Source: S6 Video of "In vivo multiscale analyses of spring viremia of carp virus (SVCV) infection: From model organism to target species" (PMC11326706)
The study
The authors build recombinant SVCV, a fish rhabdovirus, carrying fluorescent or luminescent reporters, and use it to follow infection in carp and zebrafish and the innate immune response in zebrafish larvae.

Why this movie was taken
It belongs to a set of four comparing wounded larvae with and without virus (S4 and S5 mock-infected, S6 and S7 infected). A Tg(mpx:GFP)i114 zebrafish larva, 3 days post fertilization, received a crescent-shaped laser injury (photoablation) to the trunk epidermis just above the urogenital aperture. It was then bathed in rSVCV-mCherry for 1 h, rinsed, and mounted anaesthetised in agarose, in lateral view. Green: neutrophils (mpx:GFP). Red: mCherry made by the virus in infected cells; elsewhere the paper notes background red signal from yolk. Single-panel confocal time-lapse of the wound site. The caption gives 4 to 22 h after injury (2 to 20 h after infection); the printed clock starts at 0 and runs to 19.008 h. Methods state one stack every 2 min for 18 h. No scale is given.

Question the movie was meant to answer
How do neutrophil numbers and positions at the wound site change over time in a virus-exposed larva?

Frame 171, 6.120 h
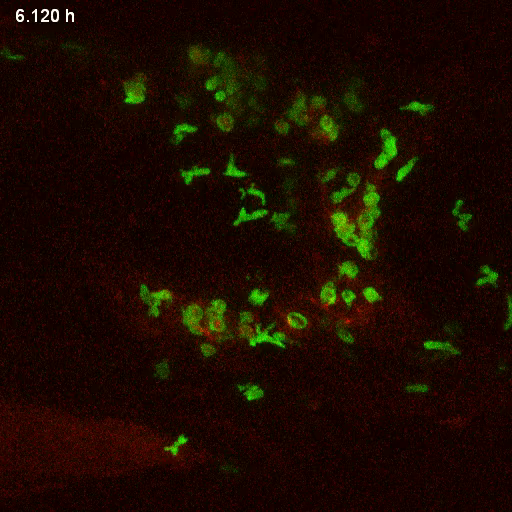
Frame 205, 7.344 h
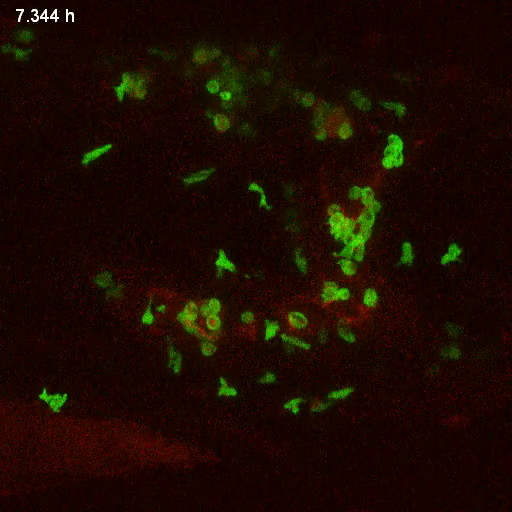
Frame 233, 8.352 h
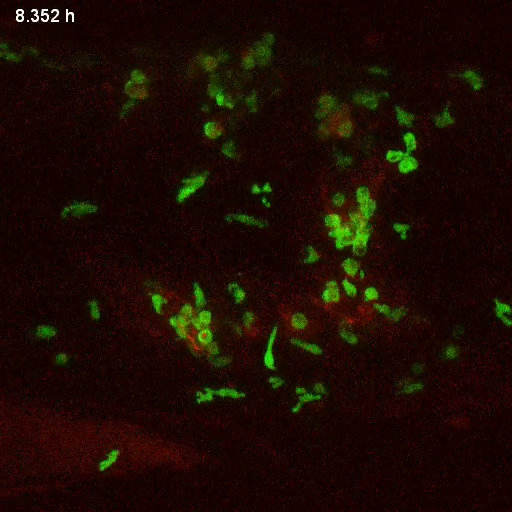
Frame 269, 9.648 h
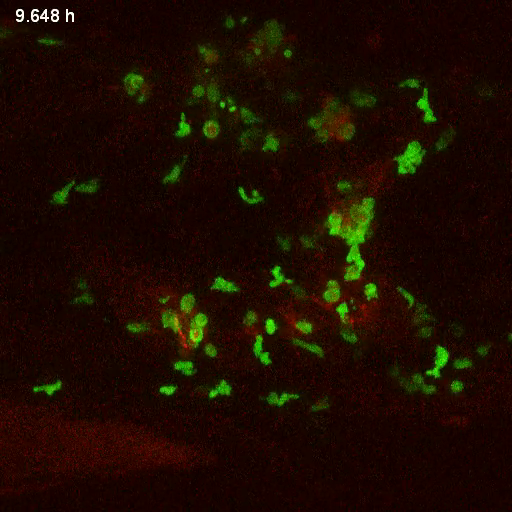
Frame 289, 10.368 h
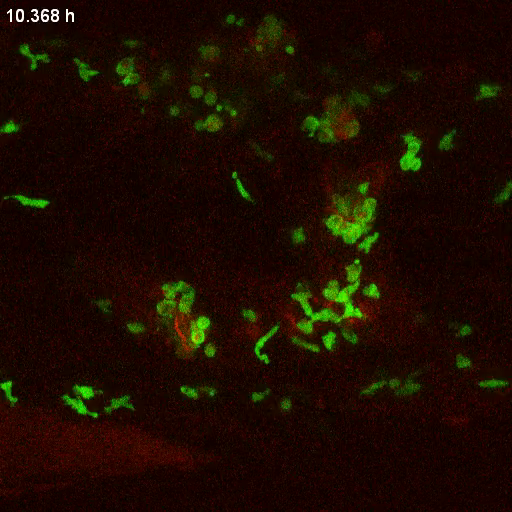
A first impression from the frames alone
One neutrophil may stay tethered to a spot in unwounded skin for about 9 h, repeatedly reshaping, before it breaks up. The notes treat several episodes separately: a branched cell reshaping in place (6-8 h), apparent three-piece fragmentation (8.35 h), regathering, a thin rod (10.3 h), a dumbbell (13.5 h), a forked cell (14.5 h), and two lobes on a bridge that breaks up (15.8 h). In the contact sheets a GFP cell lies at almost the same place in nearly every sampled frame from about 6.1 to 15.8 h. One anchored but still protrusive neutrophil explains this more simply than a series of replacements, although the sampling does not prove identity. If it is one cell, it is neither roaming nor rounded on the cut. It may be stuck by its tail, held by an unlabelled partner cell, or unable to finish detaching, and its death would follow hours of failed migration.

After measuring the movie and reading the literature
A stalled neutrophil reshaped in place for hours
In a wounded, virus-exposed zebrafish larva, one small neutrophil-marked cell crept within a small patch for about ten hours while changing shape, then lost its tail, rounded and disappeared from view; whether it died, and what held it there, was not tested.

What could not be tested comes first: the movie is a flat projection with no nuclear, macrophage or death label, so cell type, depth, anchoring and death are inferred. The complete sequence was seen once, in one of four movies.

The first reader guessed that several episodes inside the crescent were one cell. They were. A small GFP-positive cell creeps in from the right at about 4.7 h and stays in a small patch until 15.8 h. Other neutrophils brush past; it remains. In 231 of 267 frames free of merged visitors its total GFP stays within 18.5-21.3k (10th-90th percentile), while other cells span 11-53k. A search blind to this cell recovered it for frames 134-468, among 30 long-stationary objects in four movies; its shape varied most of the 25 listed.

It becomes a T, beads, a rod, a dumbbell, then two lobes on a thread. The apparent break-up at 8.35 h was not real, since the pieces regathered. A tether is not shown: no pixel stays occupied for more than about half the time and the body creeps.

At frames 441-446 the thread parts, beads are left behind and the body rounds. At 466-469 its peak signal drops from 192 to 116 while a ball about 50 px away holds at 211-218, so the whole field did not defocus. Death or clearance is likely but unproven: that same ball later vanished and returned, and a rounded cell in mock S5 persisted for hours.

Virus is an unlikely cause. Red in the cell is no higher than in mock cells of similar green. It rises only at the end, when a red-bearing cell touches it. The red patch sits above the spot and comes late. Stalled cells occur in both mock movies, but strongly branched ones were 4 of 21 in infected and 0 of 9 in mock, too few to compare. S7 holds two or three partly similar cells; mock S5 one that remodels only modestly.

The paper plots mean wound GFP only; Fig 12, S12, Fig 10, S10 and the text read show no such cell. The nearest paper I opened describes zebrafish pioneer neutrophils that stop, round and seed swarms. What is left as new is one cell's ten hours of stationary reshaping, with rounding last and no swarm. Nuclear, macrophage and death reporters in three dimensions would decide what it is and how it ends. It is a modest single-cell lead.

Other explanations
1. Successive neutrophils at one spot: rejected by full-rate viewing and steady summed GFP. About 2%.
2. Anuclear neutrophil fragment. For: below-median area and GFP, beads, long stall. Against: about a quarter of neutrophil-marked objects are as small; published cytoplasts move more. About 20%. No nuclear label, so untested.
3. Non-neutrophil mpx:GFP cell (macrophage or Langerhans-like). For: sessile, branched. Against: it crept in, typical GFP brightness, rod and bead stages. About 10%. Untested.
4. Squeezed between tissue layers or failing to detach. For: rod and dumbbell. Against: both ends move. About 35%, compatible with the main explanation. Untested.
5. Slow apoptosis during the whole stay. For: beads. Against: about 10 h of reversible remodelling at steady GFP. About 15%; plausible for the last hour only.
6. The cell left the imaged depth at the end. For: a nearby ball did so and returned. Against: the ball was steady when the cell faded, and the cell had not returned by frame 530. About 30% for the ending.
7. Light damage: about 10%; not testable without unimaged controls.

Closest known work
Nearest opened: PMC8298094. Single pioneer neutrophils in mpx:GFP zebrafish wounds stop and round up, stay viable and seed swarms, which shed fragments. Same: a single stopped neutrophil, fragments. Left as new: a stop lasting about 10 h away from the cut, with continuous reshaping, rounding last, and no swarm.
PMC6684839 (opened) and PMC6856356 (opened): population retention and dispersal at zebrafish wounds; the passages read describe no such single cell.
PMC13419584 (preprint, opened): anuclear neutrophil cytoplasts in mouse lung reshape more but are motile.
Openings only, not opened: PMC4490561 (beads on a string in apoptotic monocytes), PMC3808352 and PMC9630475 (uropod retraction defects), PMC5976802 (neutrophil death in virus-then-bacteria zebrafish infection).

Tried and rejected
Occupant replacement (rejected). Real break-up at 8.35 h (rejected: pieces rejoin). Fixed anchor (not supported). Field-wide defocus as cause of the fading at 466-469 (rejected: ball steady); defocus of this cell alone not excluded. Virus in the cell before the end (no excess red over mock cells). Infected-versus-mock difference in branching (4 of 21 against 0 of 9, too few). Drift or repeated frames (rejected). Loose first tracker merged visitors and was replaced. Discarded candidates: S6 x413 y161 (merged cells), S4 x451 y296 (jumps between cells), S7 x176 y353 (wound-edge group). Step speeds of travelling cells are biased low and not relied on. My earlier wording that the loss of signal showed death was too strong.

